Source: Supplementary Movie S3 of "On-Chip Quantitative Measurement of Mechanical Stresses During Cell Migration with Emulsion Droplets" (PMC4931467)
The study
The authors place soybean oil droplets, as deformable obstacles, in narrow PDMS microchannels (14 µm wide, 8 µm high) and film migrating immune-like cells that meet them. They use droplet shape to estimate the mechanical stress exerted by cells. The cells are human HL-60 cells, differentiated into a neutrophil-like state with DMSO.

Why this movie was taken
It is the drug-treatment movie. The cells were treated with Y-27632 (10 µM, 4 h incubation in the chip according to the methods), which blocks ROCK1 kinase and so actomyosin-dependent contraction. No chemotactic agent was added to the loading medium. Single panel: a grey transmitted-light image of a horizontal channel with one oil droplet, overlaid with blue nuclei (Hoechst 33342). The HL-60 line used expresses GFP-actin, but no green or red channel is apparent in the supplied frames. The printed clock runs from 0 to 2580 s over 44 frames, so about 60 s apart if evenly spaced. Scale bar 20 µm.

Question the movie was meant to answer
How do cells treated with Y-27632 behave when they encounter a droplet in the channel?

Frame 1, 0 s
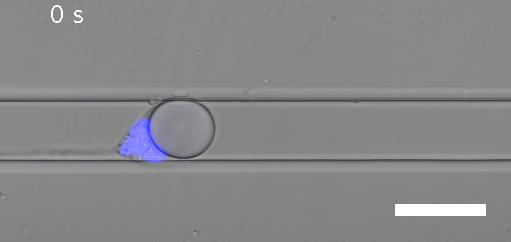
A neutrophil-like HL-60 cell sits in a 14 by 8 µm channel behind a soybean-oil droplet that nearly spans the width. Such cells normally crawl by polymerising actin at the front, while ROCK-driven myosin II contraction squeezes the rear, retracts the uropod and helps push the nucleus, the bulkiest organelle, through tight gaps. The droplet is both obstacle and force gauge: surface tension keeps it rounded, so a sufficiently strong push should dent or elongate it, and a weaker one may only move it along. With Y-27632 blocking ROCK, the experiment asks what the cell can still do with actin-driven protrusion but little contractility.

The cell is already in contact. Its body is wedged between droplet and one side wall, and the Hoechst-stained nucleus fills most of that wedge, its front moulded to the droplet's curve. The droplet keeps a smooth, rounded outline, so the nucleus appears to be yielding more than the oil. A thin edge of cytoplasm reaches along the droplet toward the opposite wall. Behind, a long, thin strand trails along the channel, probably an unretracted tail, as reported for ROCK-inhibited leukocytes. It suggests that the cell arrived from that side, though one frame cannot show movement.

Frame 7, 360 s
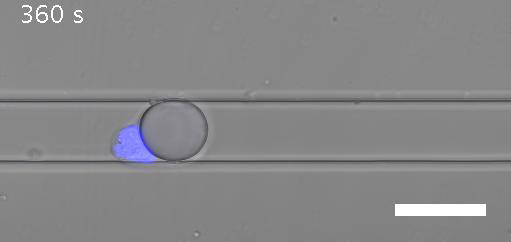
The cell loses its stretched, polarised shape and makes no headway, as might be expected if actin protrusion continues without enough contraction to bring the nucleus through. The cytoplasmic edge reaching toward the opposite wall withdraws over the first few minutes. The nucleus extends a thin tongue into the gap between droplet and side wall, longest at 180 s, but it is back by 240 s. The square-cut Hoechst overlay makes its exact reach uncertain.

The trailing strand shrinks to a stub by 120 s and is then gone, while rounded bodies lie farther back in the channel. The tail probably broke and beaded under membrane tension, though partial resorption is possible. The cell's rear is now blunt and rounded.

Cell and droplet have together slipped back by roughly 2 µm relative to the channel wall, away from the presumed direction of travel, with the droplet still smoothly rounded. The cell is therefore neither driving the droplet forward nor visibly denting it; slight channel flow may explain the drift.

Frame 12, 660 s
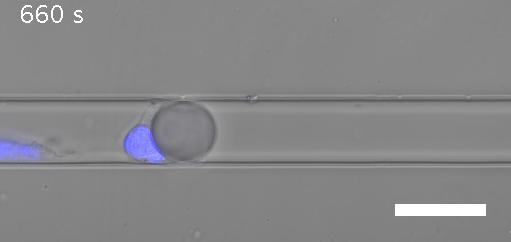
A second ROCK-inhibited cell crawls in from behind, so the drug has not abolished migration in open channel. It sends ahead a thin, ragged process, faint at 600 s and advanced by roughly 9 µm a minute later, with an elongated nucleus following about 8 µm behind the tip. The loose rounded body nearby moves only about 2 µm in that minute, so flow alone is unlikely to carry the cell. Actin-driven protrusion in confinement, where walls supply traction, is probably enough.

The first cell remains behind the droplet, its nucleus compact and still moulded to the oil. By 600 to 660 s it again spreads a thin cytoplasmic edge along the droplet toward the opposite wall, so protrusion persists without the nucleus passing.

Cell and droplet advance together by about 2 µm, reversing the earlier slip. The loose body drifts the same way by about 4 µm, so flow could explain this as well as pushing. The droplet stays rounded; its slight change in outline coincides with a focus shift.

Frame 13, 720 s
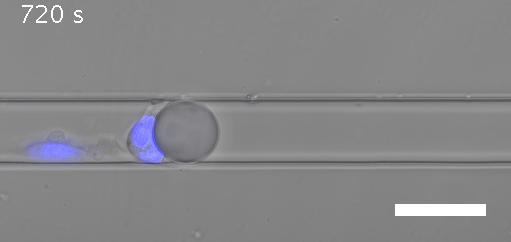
The second cell keeps crawling at about 8 to 9 µm/min despite ROCK inhibition, and its nucleus comes with it. Its ragged cytoplasmic front now reaches to within 1 to 2 µm of the first cell's rear, and the nucleus, long and narrow along one wall, has advanced by a similar distance. The loose rounded body moved only about 1 µm and now lies beside this nucleus, so the cell has overtaken it. That strengthens the case for active migration over flow. Probably, protrusion with wall traction can haul the nucleus where nothing blocks the channel.

The first cell's nucleus flattens against the oil, spreading about 2 µm toward the opposite wall, with cytoplasm now visible behind it. The cell may be pressing its nucleus forward or simply repositioning it, and a focus change may exaggerate the difference. The droplet advances less than 1 µm and stays round, so the nucleus still yields before the oil does. The second cell has not clearly touched the first, so this reshaping need not reflect a push from behind.

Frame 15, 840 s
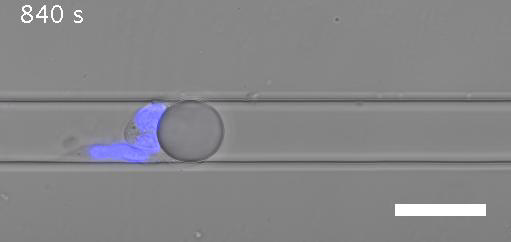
The second ROCK-inhibited cell crawls into the first and wedges between it and the side wall. Its nuclear front advances about 6 µm in the first minute and 9 µm in the second. The nuclear rear lags, then catches up, so the nucleus stretches before its back follows, and a short tapered tail trails behind. The loose body moves only about 3 µm and is left behind, further favouring active crawling over flow. Some rear retraction evidently survives the drug, perhaps through residual myosin activity or membrane tension.

The first cell's nucleus shifts along the droplet toward the opposite wall, into the space its cytoplasmic edge had occupied. It now forms two lobes with granular cytoplasm bulging behind, consistent with a pliable, lobulated neutrophil-like nucleus. The shift begins before the second nucleus arrives, so the cell may have started it itself, with the newcomer then displacing it further.

The droplet advances only about 1 µm and remains round, so even two crowded cells do not visibly dent it.

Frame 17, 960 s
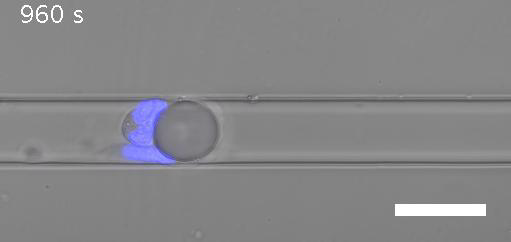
The second cell drives its nucleus into the narrowing corner between droplet and side wall, where it slows. Its nuclear front advances about 4 µm in the first minute but only about 2 µm in the next, ending as a pointed wedge under the oil. The nuclear rear closes up by about 5 and then 3 µm, so the nucleus shortens, while a faint tail persists. Low contractility may limit the push needed to squeeze it farther, but the tightening gap alone would also slow it. The cell's front may already be ahead of its nucleus: by 960 s a faint, thin strip appears along the same wall, up to about 5 µm beyond the droplet.

The first cell's lobes spread into a crescent against the droplet and opposite wall, with granular cytoplasm still behind, so the two nuclei now line the oil's rear.

The droplet backs up about 1 µm in the second minute, although loose bodies still drift forward; simple flow therefore explains this poorly. A pale crescent at its far side could be thin cytoplasm that has slipped past, but the focus shift could also produce it. The outline shows no clear dent.

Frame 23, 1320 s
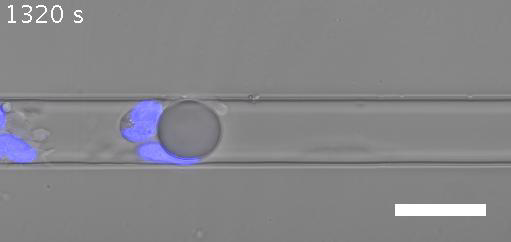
The second ROCK-inhibited cell sends a long leading process past the droplet along its wall while its nucleus lags in the gap. A thin strip emerges beyond the oil and its front runs out at about 6 to 8 µm/min, slowing to 3 to 4 µm/min: about 12 µm ahead of the droplet at 1020 s, 26 µm at 1140 s and 38 µm at 1320 s. By the end its bulk lies well ahead of the oil, so the connection is faint and a nucleus-free fragment is possible. Protrusion with wall traction evidently works without full ROCK activity; bringing the nucleus after it is harder.

The nucleus is still being drawn in. Its tip advances about 5 µm, mostly before 1200 s, against about 3 to 4 µm at the rear, and reaches just beyond the droplet's midpoint as a thin tongue with a bulkier back. Pulling by the leading process is a likely cause.

Cytoplasm has also passed on the opposite side, strengthening the reading of the pale crescent. It spreads as a ragged lobe, then draws down to a small bulb. It probably belongs to the first cell, whose nucleus stays behind.

The droplet slips back about 1 µm, then recovers by 1140 s and holds, without a clear dent. A third cell sends ragged cytoplasm into the channel from about 1200 s, followed by a nucleus by 1320 s; a second Hoechst patch could be another lobe or another cell.

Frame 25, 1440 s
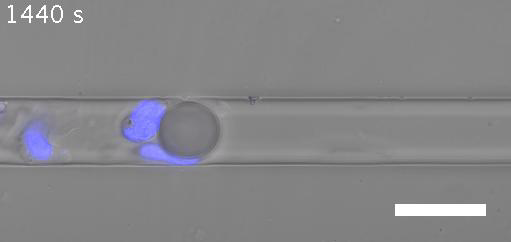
The newly arrived cell hauls its nucleus fully into the channel, so a third ROCK-inhibited cell can also move where nothing blocks it. Thin, irregular protrusions extend and remodel ahead of the nucleus, whose front advances about 3 µm and then less than 1 µm. In the second minute its rear enters view and closes up by at least 5 µm, leaving the nucleus compact and tilted across the channel. Some rear retraction again seems to survive the drug, though progress is slower than the second cell's.

The other Hoechst patch comes forward, then largely disappears at 1440 s. It may be a lobe drawn into this nucleus or another cell backing out; the small round body beside it also retreats about 2 µm, so the nucleus is not simply carried by flow.

Past the droplet, the second cell's probable leading process stops advancing, about 38 µm ahead of the oil, and gathers into a shorter, thicker lens against the wall. Its nucleus stalls at the same time, the tip still under the oil, so the front is no longer gaining and the nucleus no longer follows. The first nucleus remains behind, and its far-side bulb becomes faint, perhaps retracting, but focus shifts too. The droplet holds its place, without a clear dent.

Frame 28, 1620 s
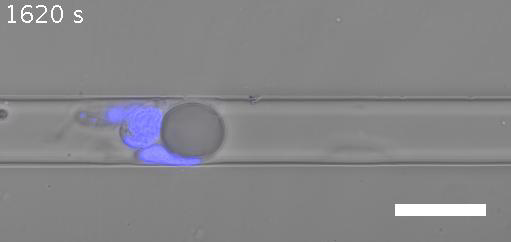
The third ROCK-inhibited cell crosses the open channel and joins the crowd behind the oil, repeating the second cell's behaviour. Its nucleus leads off toward the opposite wall to the second nucleus, the front advancing about 7 and then 10 µm/min. The rear moves only about 2 µm in the first minute, then 7 to 9 µm/min, so the nucleus stretches before its back follows. Its faint signal mid-journey probably reflects a different focal depth. The small body behind barely moves, again favouring crawling over flow. A thin, granular tail persists, so rear retraction is incomplete; its few Hoechst specks are unexplained.

By 1620 s this nucleus overlaps the first cell's, which shifts about 1 to 1.5 µm away from the newcomer's wall, probably displaced by it. The second nucleus remains stalled under the droplet.

The droplet advances about 1 µm in the last minute, coinciding with this arrival, so a collective push is possible. Its slight elongation accompanies a focus shift and is not a clear dent.

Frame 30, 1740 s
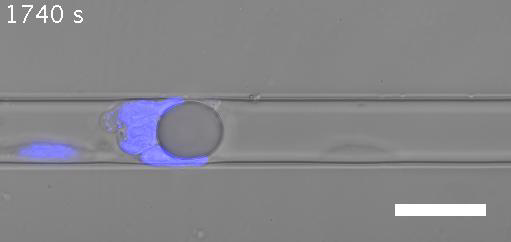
The third ROCK-inhibited cell finishes packing in behind the droplet and retracts its tail, slowly at first and then faster (about 1.5, then 3.5 µm/min), into a short, rounded, granular rear. So the retraction I called incomplete was delayed, perhaps driven by residual myosin activity or membrane tension.

Its nucleus merges with the first cell's in projection, and a Hoechst-stained tongue, probably the newcomer's, enters the corner between oil and wall, advancing about 3 and then 2 µm. A small textured patch and a faint strip beyond the droplet on that side suggest its cytoplasm is leading again. At the opposite wall, the second nucleus creeps on by about 1 µm, so it had not fully stalled, although its leading process stays put.

The droplet's rear edge backs up about 1 µm and its front edge less. Nuclei wedging along both sides could draw the oil back as they slip past. They may also squeeze it: its length exceeds its width by about 16%, against 10% at 1320 s, before the second side was occupied, though focus has varied. There is no local dent.

A fourth cell's elongated nucleus follows along the second cell's wall, its front advancing about 10 µm in the last minute: open-channel migration remains fast.

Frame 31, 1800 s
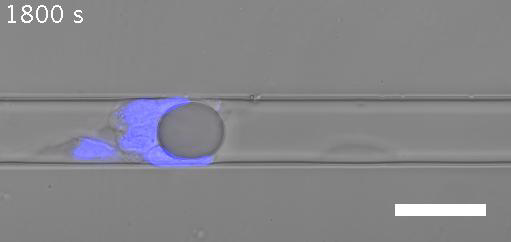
The fourth ROCK-inhibited cell crosses the last open stretch and reaches the crowd at close to the speed of the earlier arrivals. Its nuclear front advances about 8 µm and its rear about 12 µm, so the nucleus shortens and thickens as its back catches up. Cytoplasm tapers into a tail several micrometres long behind it, so the cell rear lags even though the nucleus is being brought forward. Granular cytoplasm now fills the corner between the crowd and the second cell's wall, probably the newcomer's leading edge, though it could be the second cell's rear.

Ahead, the third cell draws in its granular rear by another 2 µm or so. The nuclear tongue at its wall gains about 1.5 µm, and the second nucleus creeps on by about 1 µm at both ends, translating rather than stretching. Its tip is now about 5 µm past the droplet's midpoint, close to the far edge. This creep was under way before the newcomer arrived, so it needs no push from behind.

The droplet moves forward less than 0.5 µm but becomes slightly longer along the channel and narrower across it, its length now about 20% above its width. The two flanking nuclei are probably squeezing it, gently and without a local dent, as they slip past.

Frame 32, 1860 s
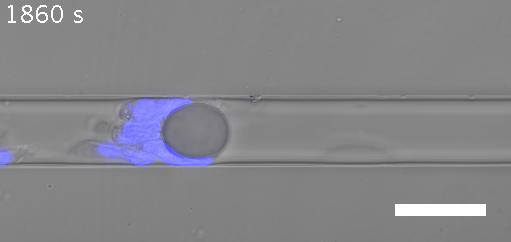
The fourth ROCK-inhibited cell squeezes its nucleus into the crowd along the second cell's wall. The nuclear rear advances about 5 to 6 µm, and its narrowed front now merges in projection with the second nucleus, so this nucleus is probably elongating again as it enters the tighter space. The tail tip comes forward by roughly 7 µm, so rear retraction keeps pace here, although about 6 µm of cytoplasm still trails the nucleus.

The droplet moves forward about 1 µm at both edges, with the packed nuclei following, while a blurred rounded body behind the crowd does not advance. That favours a collective push over flow, but the step is small and resembles earlier back-and-forth shifts. The oil stays mildly elongated, about 13.9 by 11.4 µm against 13.4 by 12.2 µm at 1320 s, consistent with nuclei pressing on both sides; it has no local dent. The second nucleus's tip does not gain on the wall, so its slow slipping past has paused.

The third cell's thin leading strip now reaches about 8 µm beyond the droplet, so protrusion outruns the nucleus there too. A fifth nucleus enters along the second cell's wall behind thin, ragged protrusions, so recruitment continues without any added attractant.

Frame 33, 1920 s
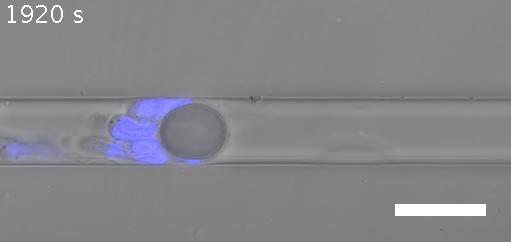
The crowd behind the droplet rearranges while giving a little ground. The nucleus between the two wall-side groups, probably the first cell's, separates clearly from the third cell's nucleus and bulges about 2 µm rearward inside a smooth, rounded cell rear. Crowding may be squeezing this cell back, though some of the new clarity comes from a focus change.

The second nucleus loses ground: its Hoechst tip under the oil withdraws by about 2 µm and now appears as a small patch apart from the bulk behind. It may be thinned to a neck there, but a focus or threshold effect could create the gap. Far ahead, the front of its probable leading process slips back about 1 µm after holding for some ten minutes, so a real loss of pull is plausible. The third cell's nucleus holds its place at the opposite wall. The droplet backs up about 0.5 µm, undoing part of the last step, so no sustained collective push is evident and no dent is clear.

The fourth cell slows, its nuclear rear and tail gaining only 2 to 3 µm as it jams. Meanwhile the fifth cell's elongated nucleus advances about 10 µm, so open-channel crawling remains fast despite ROCK inhibition.

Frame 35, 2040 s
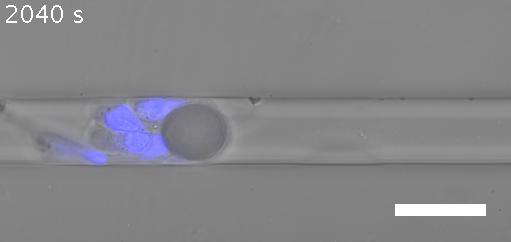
The second cell now retreats at both ends of its hold on the gap. Beneath the droplet its separate Hoechst patch fades almost completely, and its nuclear bulk lifts about 1 µm off the wall, while the front of its probable leading process, far beyond the oil, draws back about 3 µm in two minutes. Their coincidence suggests that the nucleus recoils as the protrusion ahead stops pulling, though a focus or threshold change could still hide a thin nuclear tip.

At the opposite wall, the third nucleus's tip withdraws about 1.5 µm and its rear comes forward about 1 µm, so it shortens. The thin leading strip beyond it also shortens, by about 2 to 3 µm in the last minute, and widens into a blunt lobe. The droplet moves forward less than 0.5 µm and stays round.

The first nucleus tilts toward the third cell's wall and comes away from the oil, leaving granular cytoplasm between them, perhaps squeezed out by the fourth cell, whose rear rounds up after advancing about 2 µm.

The fifth cell's nuclear front advances about 7 µm, then only 2 to 3 µm, before clear contact with the crowd. A long, oblique strand runs back from it to the opposite wall. This is probably an unretracted tail that could be holding the cell back, although another cell's protrusion is possible.

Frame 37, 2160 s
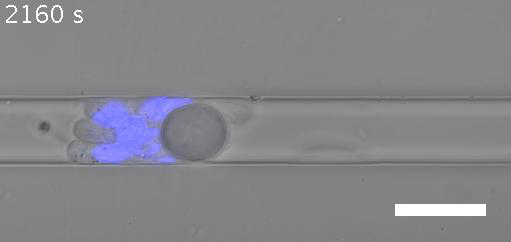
The fifth ROCK-inhibited cell packs into the crowd along the second cell's wall, and the others give way rearward. Its nucleus advances about 5 µm, then its rear gains another 4 µm while its front merges with the other nuclei. Meanwhile, the neighbouring cell's smooth, granular rear, probably the fourth's, bulges back about 4 µm, and the nucleus nearer the opposite wall shifts back 2 to 3 µm. The droplet ends within about 0.5 µm of where it started, still rounded, so crowding displaces soft cells more readily than oil.

The fifth cell's strand shortens as the dark body at its far end comes in, by about 9 µm in the last minute. This supports a tail retracting after delayed release.

The third nucleus regains about 1 µm along its wall, with a clearer cytoplasmic lobe beyond the droplet, probably its leading edge. A Hoechst patch also reappears at the second cell's corner, so thin tips can drop out of view; but it ends about 4 µm short of the droplet's midpoint, whereas the tip lay about 4 µm past it at 1860 s. Most of the lost penetration is therefore real. The front of the second cell's probable leading process has also drawn back another 2 µm.

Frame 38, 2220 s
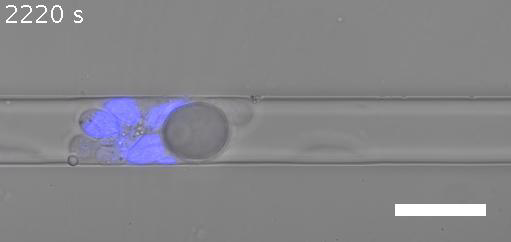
The ROCK-inhibited crowd reshuffles without getting through: the nuclei that overlapped in projection separate around a pocket of granular cytoplasm. One fills the smooth, rounded cell end at the back, and the Hoechst edge on that side lies about 3 µm farther rearward. Beside the second cell's wall, by contrast, the rear of the bulky Hoechst mass lies about 7 µm nearer the oil, leaving pale, granular cell bodies behind. The fifth nucleus may have moved forward there, but cells could have traded places, or a nucleus could have dropped out of the Hoechst display. Sharper borders also reflect focus.

The third nucleus's tip withdraws about 1 µm, and its probable cytoplasmic lobe beyond the droplet rounds up, so protrusion past the oil is again not sustained. The droplet advances less than 0.5 µm and stays round.

The dark body behind the crowd is gone from its place, and a small ring-like body now touches the crowd's rear. If they are the same, it moved roughly 10 µm, consistent with continued tail retraction.

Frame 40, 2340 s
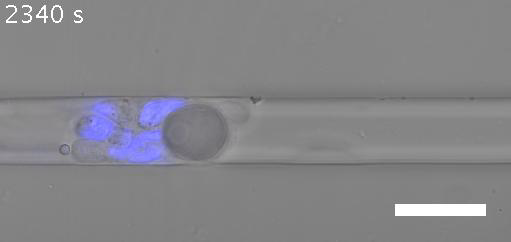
The ROCK-inhibited crowd loses more of its nuclear grip on the gaps beside the oil. At the second cell's wall, the Hoechst-stained tip holds for a minute, then withdraws about 2 µm. Far beyond the droplet, the front of that cell's probable leading process also slips back about 1.5 µm over the two minutes. The third nucleus recedes more gradually, its rear shifting back about 1.5 µm and its tip about 1 µm. The rear nucleus beside that wall also moves back about 2 µm, while the granular cytoplasm shifts toward the wall in the space left between the nuclei. Probably the cells are relaxing and re-sorting, without enough sustained force to hold bulky nuclei in the gaps, although the square-cut, blurred Hoechst overlay may exaggerate tip loss. The droplet stays put without a local dent, and the third cell's probable lobe beyond it remains small.

Hoechst lobes reappear behind the second cell's nuclear bulk, so the 7 µm forward shift I reported at 2220 s was probably largely signal dropout. The ring-like body moves about 2 µm rearward, weakening its reading as a retracting tail. Blurred Hoechst signal briefly enters behind, possibly a sixth cell.

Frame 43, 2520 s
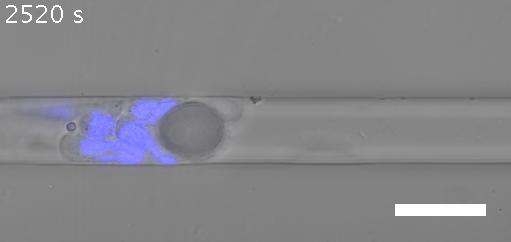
The ROCK-inhibited cells regain a hold on one side of the oil while the crowd gives way rearward. At the second cell's wall, a Hoechst-stained tongue moulds along the droplet and pushes back into the corner by about 3 µm, mostly between 2400 and 2460 s, recovering the latest loss but still short of the droplet's midpoint. Protrusion therefore still cycles, probably without enough contraction to draw the nuclear bulk through. The second cell's probable leading process far ahead no longer moves.

The droplet backs up about 1 µm and stays rounded. The third nucleus retreats 1.5 to 2 µm and its lobe beyond the oil about 1 to 1.5 µm, so they largely follow the droplet. The pale rear cell bulges back about 2.5 µm, and the small ring-like body shifts sideways, probably displaced. Hoechst now fills much of this cell, but straight-cut edges make nuclear movement there uncertain.

One cell is probably backing out along the third cell's wall. Its nucleus, at the crowd's rear at 2340 s, blurs and then lies progressively farther back, its front edge behind the crowd by 2520 s, while the crowd holds one nuclear lobe fewer. A sixth cell arriving out of focus remains possible.

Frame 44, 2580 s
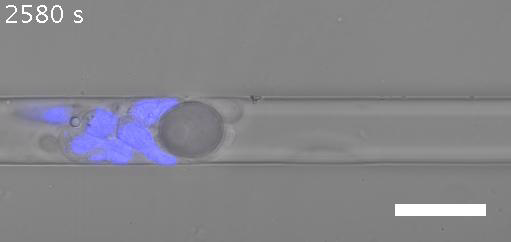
The ROCK-inhibited cells end the movie still jammed behind a rounded droplet. At the second cell's wall, one nucleus keeps its elongated tongue wedged against the oil without gaining ground. The neighbouring lobed nucleus separates from it, its front lying about 2.5 µm farther back. That nucleus also appears to settle about 2 µm deeper into the rounded rear cell, whose outline barely moves, though the earlier straight-cut Hoechst edge exaggerates this shift.

The third nucleus's tip creeps about 0.5 µm along its wall, and the cytoplasmic lobe beyond the droplet persists, with a second small bulge now visible beside it; sharper focus may have revealed both. The nucleus behind the crowd brightens, partly by coming into focus, and its peak shifts back by about 1 µm, which fits a cell slowly backing out.

Overall, these cells crawl readily in open channel and send cytoplasm past the oil, one process probably reaching about 38 µm ahead before drawing back to about 30 µm, but no nucleus visibly passes. The droplet was at most mildly elongated, never locally dented. Limited contractility probably contributes, although crowding and the narrow gaps remain alternatives.

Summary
Neutrophil-like cells crawl by actin-driven protrusion, while ROCK-driven myosin II contraction normally retracts the rear and helps squeeze the nucleus through gaps. With ROCK inhibited, the first cell is already wedged behind the droplet at 0 s, its nucleus moulded to the oil; its long tail is lost by 360 s. A second cell crawls in at roughly 8 to 9 µm/min. From about 960 s it sends a leading process past the droplet along one wall, probably reaching about 38 µm ahead by 1320 s, while its nucleus works into the gap and passes the droplet's midpoint by 1200 s. A third cell joins by 1620 s and retracts its tail late, a fourth arrives by about 1800 s and a fifth by 2160 s. The second nucleus lies deepest at 1800 to 1860 s, then its tip and the distant process both draw back from about 1920 s. Later arrivals displace soft neighbours rearward, and one cell probably backs out from about 2400 s. With slow stage drift removed, the droplet ends within about 1 µm of its starting place. It is mildly elongated around 1800 to 1860 s, when nuclei flank it on both sides, but is never locally dented.

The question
The treated cells migrate to the droplet, mould their nuclei against it and send cytoplasm far past it, but no nucleus visibly passes, and they do not steadily push it. The movie answers the descriptive question fairly clearly: 0 and 960 s show moulding, 1320 s the long process ahead of a lagging nucleus, 1800 s the deepest nuclear entry, and 2160 and 2580 s the persistent jam. It only partly answers what the drug does. In the paper's Movie S1, where no drug is stated, several nuclei squeeze past a droplet that nearly fills its channel, the first at about 20 min, although the first cell there is also held up and withdraws a process it had sent past. In Movie S2 cells drive a small droplet along by tens of micrometres but crowd around a large one. Weak contractility is therefore a plausible reason for the failure to pass, but droplet fit and crowding matter too, and each condition is one example. In other work, HL-60-derived neutrophils needed myosin II only for the tightest, 1 µm constrictions (PMC4796365). The droplet's shape sets no stress value here, and focus changes and the square-cut Hoechst overlay obscure small changes.

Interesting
First, protrusion and nuclear transport come apart. The second cell's process extends at 3 to 8 µm/min, then stalls; when its front falls back by about 6 µm between 1860 and 2100 s, the nuclear tip withdraws from about 4 µm past the droplet's midpoint to about 4 µm behind it. The nucleus may be pulled by the front and recoil when pulling fails. I am fairly confident of the timing, less so of the cause: the process's link to the cell is faint, and it could be a nucleus-free fragment. Confocal imaging of nucleus, membrane and GFP-actin would test this. Because HL-60-derived neutrophils already have little lamin A/C (PMC4796365), raising it would be the informative change in nuclear stiffness.

Second, tails persist but can retract late, as in the third cell (1620 to 1740 s). Residual myosin activity, for example through MLCK, or membrane tension could drive this. I am fairly confident of the delay in that cell, not of its cause. Untreated, blebbistatin- and MLCK-inhibitor-treated cells should be compared.

Third, at least five cells gather from one side without added attractant. The simplest reason is entry from the loading chamber, which in Movie S1 opens onto the side from which cells arrive. Signals such as LTB4 from jammed cells could add to this; differentiated HL-60 cells can swarm toward zymosan clusters (PMC7804120), but nothing here reports signalling. Empty, droplet-only and cell-occupied channels, with tracer beads and LTB4-receptor blockade, would distinguish these.

